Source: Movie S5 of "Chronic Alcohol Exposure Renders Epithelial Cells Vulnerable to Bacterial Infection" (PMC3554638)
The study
The authors grow Caco-2 human intestinal epithelial cells with 0.2% (v/v) ethanol or 0.2% water (control) added daily for about two months, then challenge confluent monolayers, either scratch-wounded or left intact, with various pathogenic bacteria, to test what long-term alcohol exposure does to the epithelium's response to infection.

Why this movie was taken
It belongs to the intact (unwounded) monolayer experiments. Confluent monolayers were infected with Pseudomonas aeruginosa (strain PAK) at about 5 bacteria per cell. Left panel: control cells; right panel: ethanol-treated cells (EtOH). Grey is phase contrast. Red is propidium iodide, a nuclear dye kept in the medium that cannot enter cells with intact membranes; red marks dead or dying cells. Time-lapse at 200× magnification, one image every 15 min, played at 15 frames per second. The clock printed in each panel (hours:minutes:seconds) runs from 0 to about 25 h. No scale bar is shown.

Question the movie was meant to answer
How do the monolayer and propidium iodide uptake change over time after adding the bacteria, and do the control and ethanol-treated cells differ in this?

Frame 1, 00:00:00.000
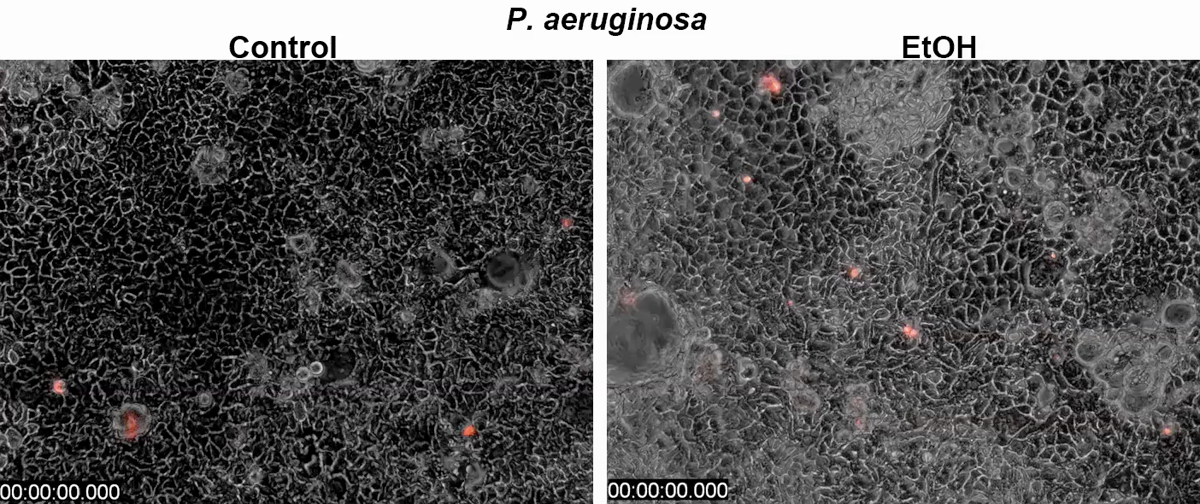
Caco-2 cells form a sealed epithelial sheet here, and the bacteria have just been added, so this frame gives the baseline for both cultures. In confluent culture these cells polarise like enterocytes: tight junctions close the gaps between neighbours, adherens junctions hold the sheet together, and ion transport can push fluid beneath it. The large round structures in both panels are probably such fluid-filled domes, or lumens and vacuoles.

P. aeruginosa PAK is known from other work to inject the toxins ExoS, ExoT and ExoY through a type III secretion needle, disrupting actin and killing cells. It does this most readily where junctions are weak and basolateral membrane is exposed. The experiment asks whether two months of ethanol has lowered the sheet's resistance to this attack.

For now both barriers look continuous, with cells meeting along phase-bright borders and no bare gaps. Propidium iodide marks only a few scattered nuclei, somewhat more in the ethanol culture, which probably reflects ordinary turnover and shedding, since infection has had no time to act. The ethanol-treated sheet is less uniform: many cells look broader than controls, and patches rise into thickened or domed areas. That could reflect chronic ethanol, or just local variation between fields. Individual bacteria cannot be resolved at this magnification.

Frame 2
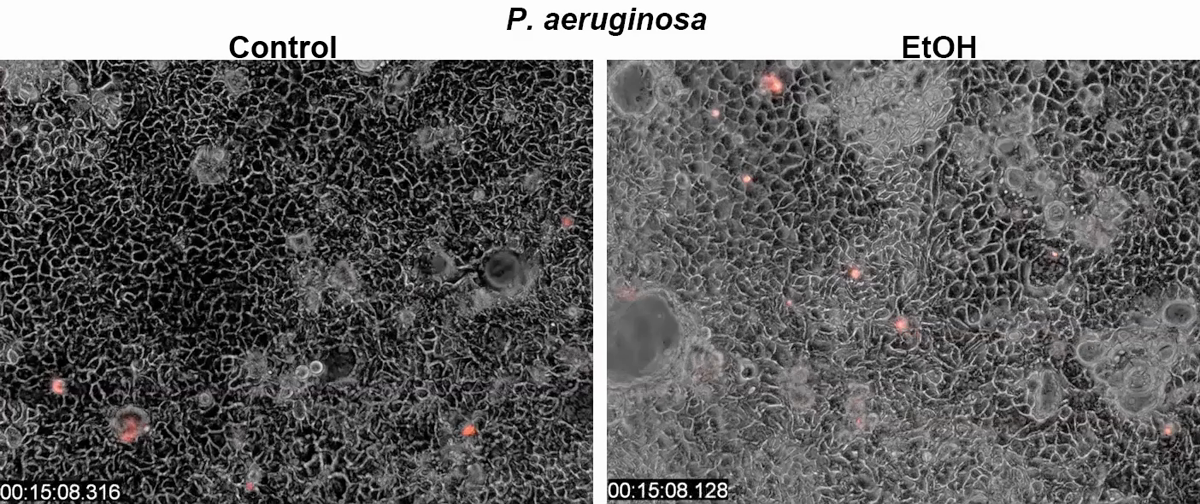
The ethanol-treated sheet is still sealed well enough to hold fluid. Beside a thickened patch at the field edge, a small blister has swollen within 15 minutes into an oval dome several cells long, while its neighbours keep their borders. In Caco-2 and other transporting epithelia, the basolateral Na⁺/K⁺-ATPase drives salt across the cells and water follows. Trapped fluid can then lift the sheet wherever its attachment to the substrate is weak, and tight junctions limit backflow. Such swelling probably accounts for this dome, which supports the earlier reading of some round structures as domes. Local detachment may have helped, and a single dome cannot be tied to ethanol or bacteria.

Cell death has barely changed. Propidium iodide marks one new small spot in the control, near the edge of the field. In the ethanol culture, a paired signal has become one slightly displaced spot, probably a loosely attached dead cell shifting. Neither culture yet shows spreading toxicity or a breach, so any bacterial attack remains below what this assay reveals.

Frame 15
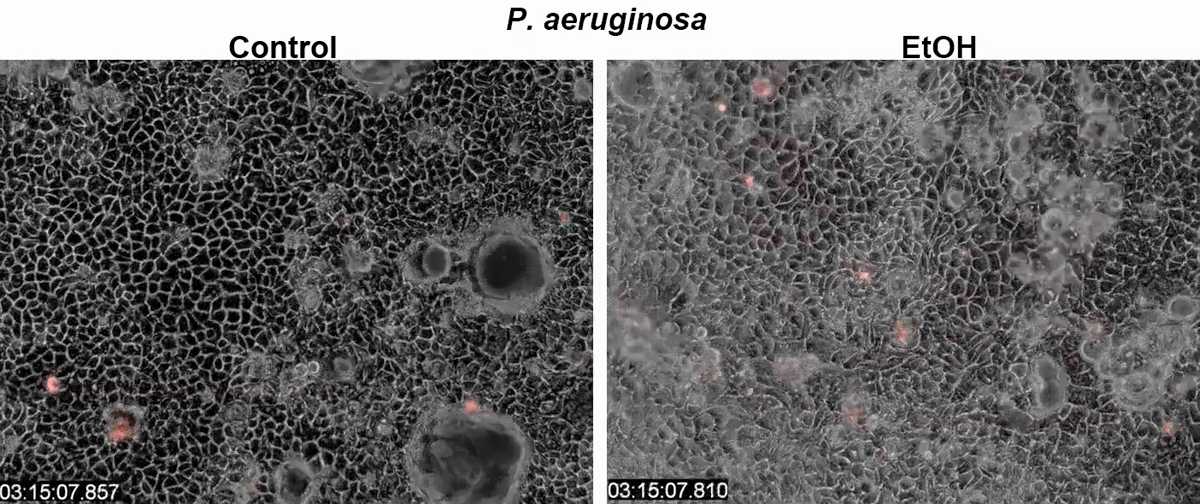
Both sheets are still pumping fluid beneath themselves, but they hold it differently. In the control, the existing dome and its smaller neighbour swell steadily. A patch that first lifts unevenly beside a propidium iodide-positive cell grows over about two hours into the largest dome in the field. Sustained growth means transport is outpacing leak, so these tight junctions are probably still competent.

In the ethanol culture, the large dome at the field edge deflates within about 90 minutes. Another rises in the centre-right area about two hours in, peaks by 2:45 and has collapsed by 3:00. So fast a collapse suggests that fluid escaped through a brief junctional opening or small tear. The oval dome beside the edge patch instead shrinks by about 2:00 and refills by 2:45, so part of this sheet can still reseal and pump. Domes also vanish within half an hour in the uninfected companion ethanol culture, so these cycles implicate neither ethanol nor bacterial toxins.

Propidium iodide remains confined to scattered cells, with no cluster of newly stained nuclei at the collapse. Neighbours keep their borders, so the leak probably needed little or no cell death.

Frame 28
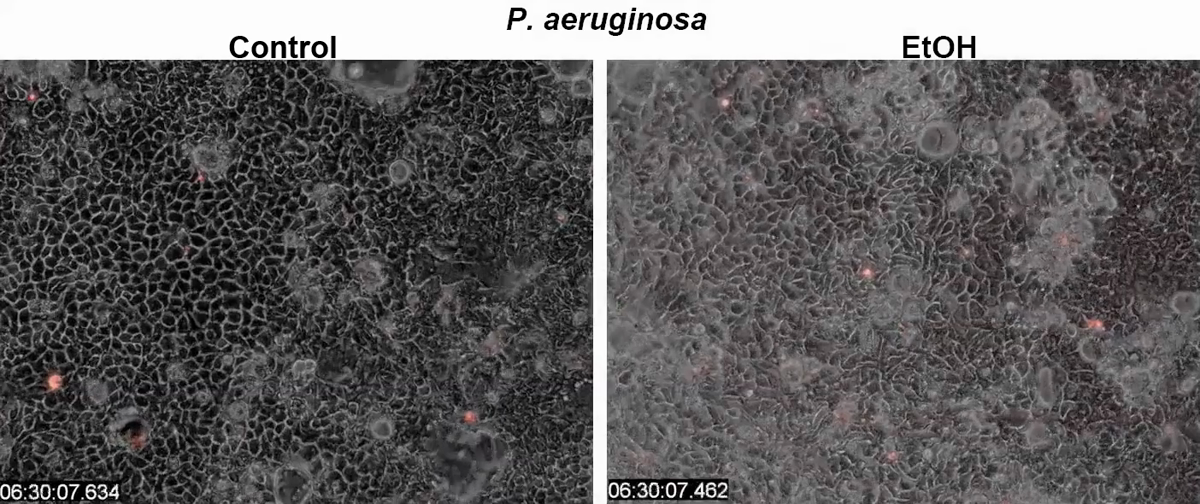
The control sheet now loses its two largest fluid stores, though not all of them. Its largest dome collapses by 3:45, leaving an uneven patch beside the same propidium iodide-positive cell. The larger of the paired domes enlarges slightly until about 4:15, shrinks, and collapses between 5:15 and 5:30; its smaller partner is gone by 6:00, leaving an uneven smooth area. None of these refills by 6:30, so leak probably exceeds transport there, through loosened junctions or small tears. Yet a blister at the field edge, which rose around 3:00, still holds fluid, so the loss is local. *P. aeruginosa* toxins acting on actin and junctions could do this, but so could weakened ion pumping or spontaneous dome cycling.

The ethanol-treated sheet also holds some fluid: a round dome beside another thickened patch swells by about 4:15 and persists, while the older oval one narrows.

Death remains sparse. The control gains only a couple of small propidium iodide spots. In the ethanol culture several fade, probably dead cells shedding or losing DNA, one brightens by the edge patch, and another stains within the raised patch where the fast dome collapsed. The faint diffuse haze there is not nuclear, so it does not show widespread death.

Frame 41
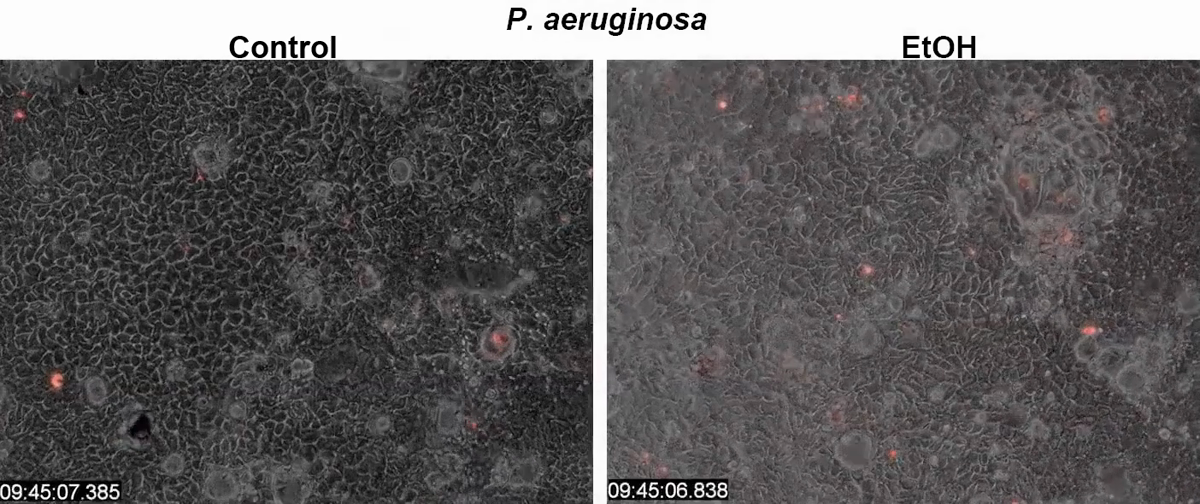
The ethanol-treated sheet now shows focal injury, centred on a cluster of raised, rounded cells. Dark cracks open from about 7:15 in the patch where the fast dome had collapsed, beside its propidium iodide-positive cell. From about 8:00 a recess with a folded rim deepens next to the cracks and widens, and stained material appears inside. Adhesion therefore seems to give way beside an old dome and a dead cell. In MDCK sheets, *P. aeruginosa* enters where cells divide or dead cells are expelled, because junctions there are incomplete (PMC4699652); the same could apply here, though pre-existing weakness or mechanical tearing could also start the breach. The nearby round dome loses its shape between 7:30 and 8:15, so it too probably leaked. New propidium iodide clusters also arise elsewhere in this culture from about 7:30.

The control has fewer new deaths. A small raised structure rounds up around a propidium iodide-positive cell by about 8:15, a smooth recess remains where the paired domes collapsed, and the stained material beside a dark pit disappears, probably shed. Most of its sheet remains continuous.

Cell borders lose about half their contrast in both cultures. The uninfected companion cultures do not show this, so altered cell shape or bacterial growth clouding the medium is likelier than time in culture; focus drift remains possible. Injury now looks greater with ethanol, though this is one field each.

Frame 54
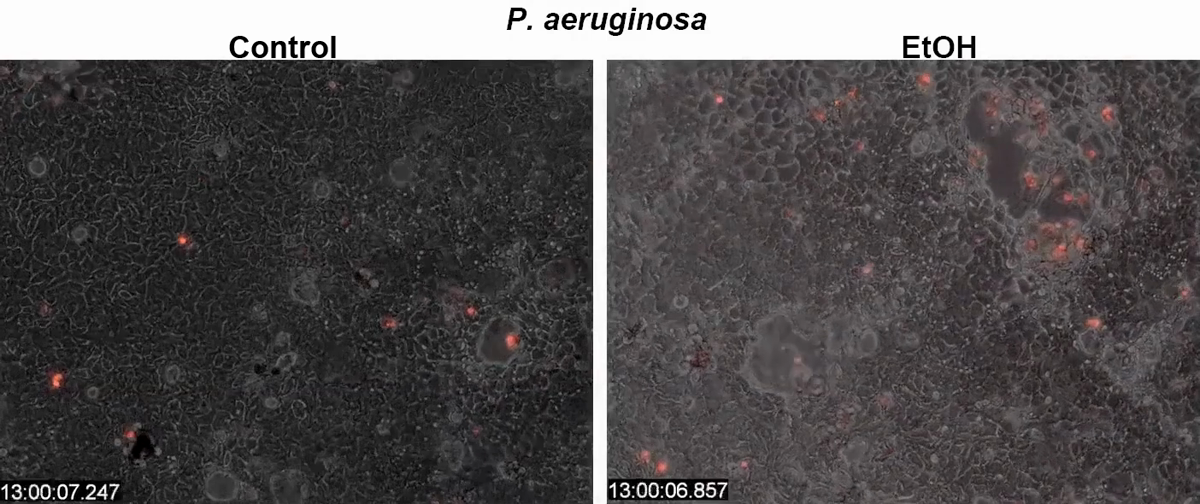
The ethanol-treated sheet is now breaking open. The recess among the raised cells becomes an elongated, apparently cell-free gap, widening most clearly after 10:45 and reaching new ground toward the field edge by 13:00. Cells on its rim lose membrane integrity as it grows: one stains with propidium iodide by 10:45, and the cracked patch below resolves into several bright nuclei between 11:15 and 12:00. Death, lost adhesion and tension in the surrounding sheet probably reinforce one another, since each opening exposes basolateral membrane that *P. aeruginosa* attacks readily in other epithelia (PMC10062669).

A second smooth, bright-rimmed area appears by 10:30, enlarges until about 12:00, then shrinks slightly. With little staining at its rim, it could be a dome or a gap made by retraction before death.

The control sheet stays largely continuous. Its rounded structure opens into a small clear area around the propidium iodide-positive cell, the nearby elongated recess disappears, and only a few new cells stain. Its borders dim further, so junctional or shape changes, or focus drift, remain possible.

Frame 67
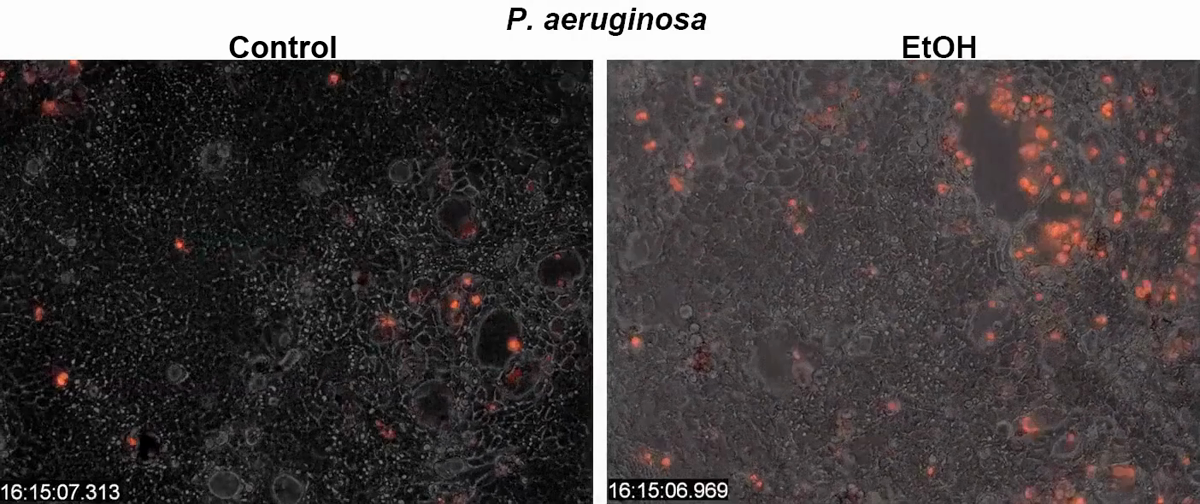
Cell death in the ethanol-treated sheet now spreads faster than the tear itself. The main gap keeps widening, to roughly twice its area since 13:00, but propidium iodide-positive spots in the field rise about fourfold, along its rim and in the sheet toward the field edge. The rise is slow until about 14:45, then steep; one cluster beyond the rim stains faintly first and brightens over the next 90 minutes. Many of these cells are still in place, so here membrane failure precedes detachment. ExoS delivered through exposed basolateral membrane could do this, with bacterial growth adding to the dose. Uninfected companion cultures show no such rise over the same hours, so time in culture alone is an unlikely cause, though medium exhausted by bacteria could contribute. Scattered deaths far from the gap by 16:15 suggest that new foci are also starting independently. The second smooth area shrinks and loses its bright rim with its margin barely stained, which fits a deflating dome better than a tear.

The control is no longer largely continuous on one side. Its clear area enlarges, and several rounded openings or blisters appear nearby from about 14:00, some containing propidium iodide-positive material. A corner cluster also stains. Borders elsewhere become granular, probably from cell rounding or bacterial growth. Control injury seems later and less lethal so far.

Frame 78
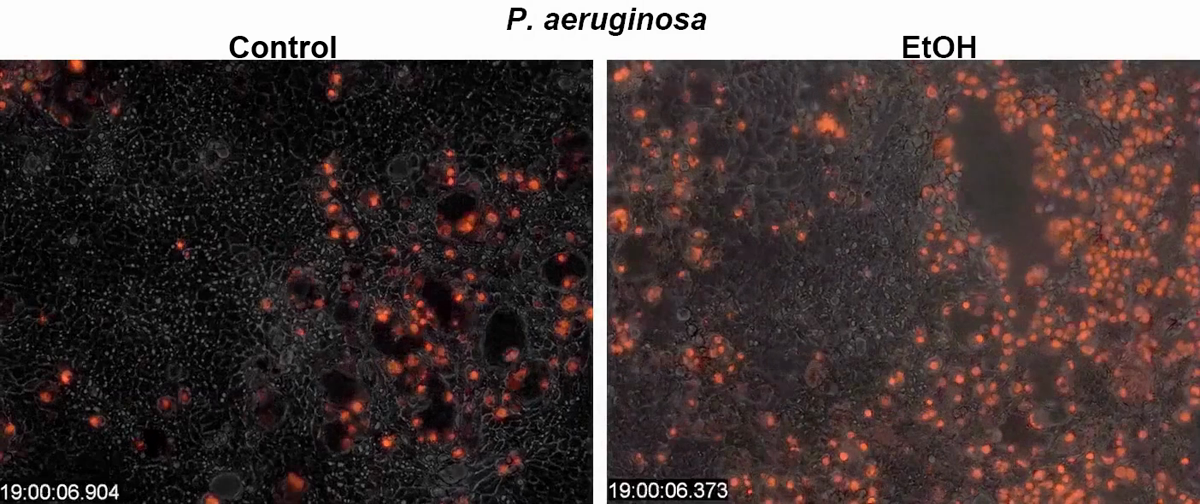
Membrane failure now sweeps through the ethanol-treated sheet as a broad, expanding zone. Between the gap and the field edge, stained nuclei roughly double to include most cells, climbing steadily, and death spreads below the gap. Most stay in place, so these cells die before they detach. The tear also grows again: a strand of cells along the gap's lower rim gives way by 17:45, and the gap extends into the dying region, about doubling in area by 19:00. Smaller smooth openings appear below it by about 18:00, among cells only partly stained. Dead cells probably no longer bear tension, and retraction may open the rest. A second death zone grows on the opposite side, while the cells between are still mostly unstained. This patchiness suggests that local bacterial contact and toxin injection matter more than toxicity or starvation throughout the medium, though both may add. The second smooth area keeps shrinking without a stained rim, so it was probably a dome.

The control now follows a similar course, so its injury is no longer mild. Openings multiply on its damaged side by about 17:45, and cells around them stain increasingly through 19:00. Its other half remains largely unstained. The difference increasingly looks like one of timing and extent, though each culture is still represented by one field.

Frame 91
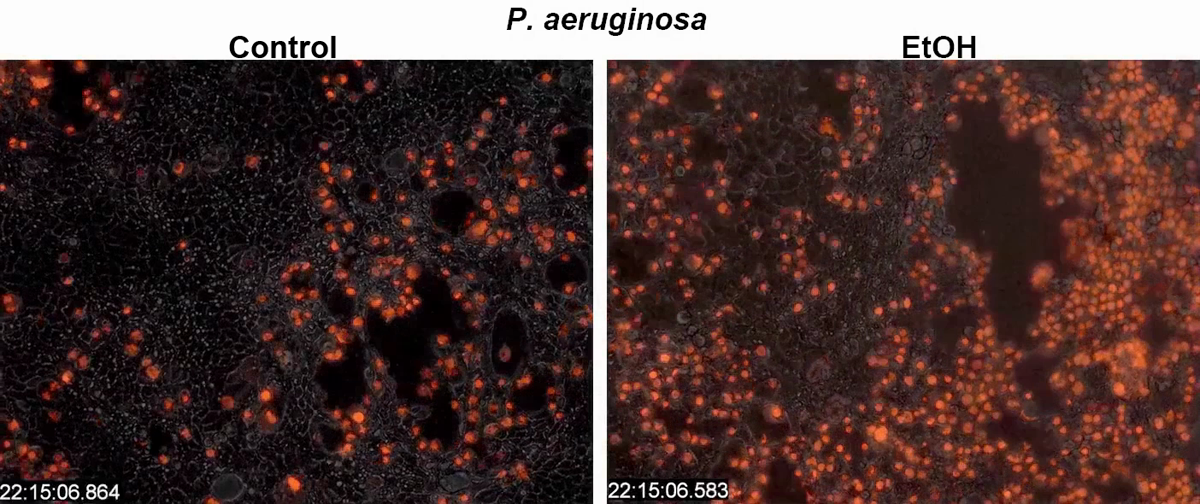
The ethanol-treated sheet is losing most of its surviving areas as the death zones join. Propidium iodide now marks nearly every cell between the main gap and the field edge, and staining fills in below the gap by about 21:15. Cells in the previously spared centre then stain one by one, though a strip beside the upper gap remains largely unstained. Scattered deaths ahead of the fronts fit spreading bacteria and new sites of toxin injection, while exhausted or acidified medium becomes a more plausible contributor.

The main gap lengthens through the dying cells below it until about 21:00, gaining roughly half its area again, then levels off. Its flanks move little, even where dead cells remain packed against them, and the smaller openings below it become sharper. Membrane failure therefore does not immediately cause detachment, but dead tissue does part in places, probably where adhesion fails or neighbours still pull.

In the control, neighbouring openings merge into one large breach as the cell bridges between them give way, and stained cells crowd its rim. Surviving neighbours may still pull on these edges. Its first clear area stays separate and narrows, with a loose stained body inside, so an opening need not spread. Deaths also increase on the opposite side, but much of that half still excludes dye, so control injury remains less extensive.

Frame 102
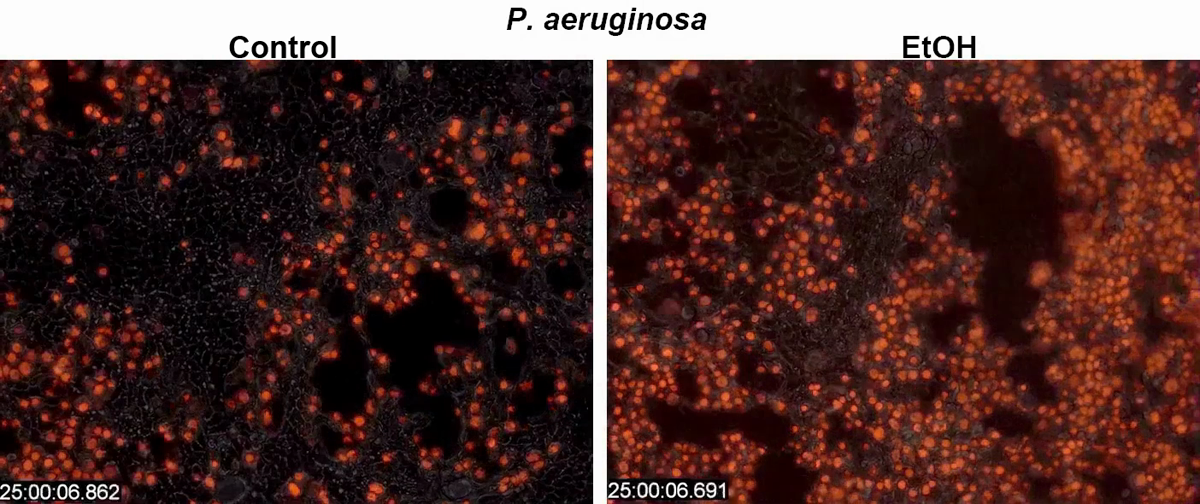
The ethanol-treated sheet has lost most of its living cells by 25 h. Propidium iodide-positive nuclei fill in across the side opposite the main gap. Two islands still largely exclude dye, the strip beside that gap and a patch near the opposite upper corner. Their survival argues against uniform poisoning by the medium, though late starvation or acidity may add to toxin injection.

Further tears open within the dying lower region. Small splits there join into a long cell-free slot by 23:45, which widens further. Here membrane failure comes before separation, so dead cells do part, perhaps as their adhesions decay or surviving neighbours pull. The main gap barely changes.

In the control, the large breach is still growing: its upper margin slows, but it joins the opening below by about 23:45, and its total area nearly doubles over this interval. Death also climbs steadily in the opposite lower corner, where stained nuclei increase nearly threefold. A broad central band remains largely unstained. Both cultures thus fail through patchy, expanding foci, with ethanol-treated cells failing earlier and more extensively in these fields; replicates must show whether ethanol is the cause.

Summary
Caco-2 cells form a barrier by sealing neighbours together, anchoring to the substrate and transporting salt and water. Infection here ends in patchy loss of membrane integrity and cohesion. Until about 6:30, few cells take up propidium iodide, while both sheets inflate and lose structures that are probably fluid-filled domes. In the ethanol culture, cracks open from about 7:15 in a raised patch where one dome had collapsed; a recess beside them deepens from about 8:00 and is a clear gap by 13:00. Death climbs around it after 14:45 and involves most cells toward the field edge by 19:00, while the gap keeps growing until about 21:00. The control develops a small opening by 13:00, several more from about 14:00 and a merged breach by 22:15 that is still growing at 25:00. By then most ethanol-treated cells are stained, except for surviving islands, whereas a broad central band of control cells still excludes dye. *P. aeruginosa* probably kills through injected toxins where basolateral membrane is exposed, as known from other epithelia (PMC10062669), with each breach exposing more. The movie shows neither bacteria nor toxins directly.

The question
The movie answers partly. It clearly shows both monolayers progressing from sparse staining (0:00, 3:15) through focal openings (13:00) to expanding death and tissue loss (19:00, 25:00). The cultures differ in timing and extent: at 13:00 the ethanol-treated sheet has the larger gap and a stained rim, at 19:00 most cells beside that gap are stained, and at 25:00 staining covers about 49% of its field against about 15% of the control. The control follows a similar course later and less completely. The companion movie of uninfected cultures shows no rise in staining over 25 h with or without ethanol, and borders stay sharp, so the death here most likely depends on the bacteria. Ethanol cannot be assigned as the cause from one field each, especially as the ethanol-treated sheet started less uniform.

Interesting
1. Most large domes collapse hours before widespread death, and the ethanol breach starts beside a collapsed dome that contains a dead cell. Barrier leak or weakened ion transport may precede membrane failure, and such sites may let bacteria in, as extrusion sites do in MDCK sheets (PMC4699652). Confidence is moderate for the order and low for infection as the cause: uninfected ethanol-treated cells also lose domes within half an hour, though they raise large new ones up to 25 h. Test: measure electrical resistance and dextran flux alongside propidium iodide, with and without bacteria, and follow many dome sites.

2. Death expands from openings while islands survive, including a strip beside the main ethanol gap, and the control's first opening narrows without spreading. Local bacterial access may set susceptibility, but exposure at an edge is evidently not sufficient. Confidence is high for patchiness and low for mechanism. Test: image fluorescent PAK and type III secretion mutants after small laser wounds, and stain junctions and polarity markers in surviving islands.

3. Stained cells often stay packed in place along the main gap's flanks, yet the gap lengthens through dying tissue below it between 17:45 and 21:00, and a new slot is open there by 23:45. Membrane failure and separation are evidently different steps: dead cells may stop pulling at once but lose adhesion later. Confidence is moderate. Test: combine traction microscopy, live E-cadherin imaging and myosin or protease inhibition.

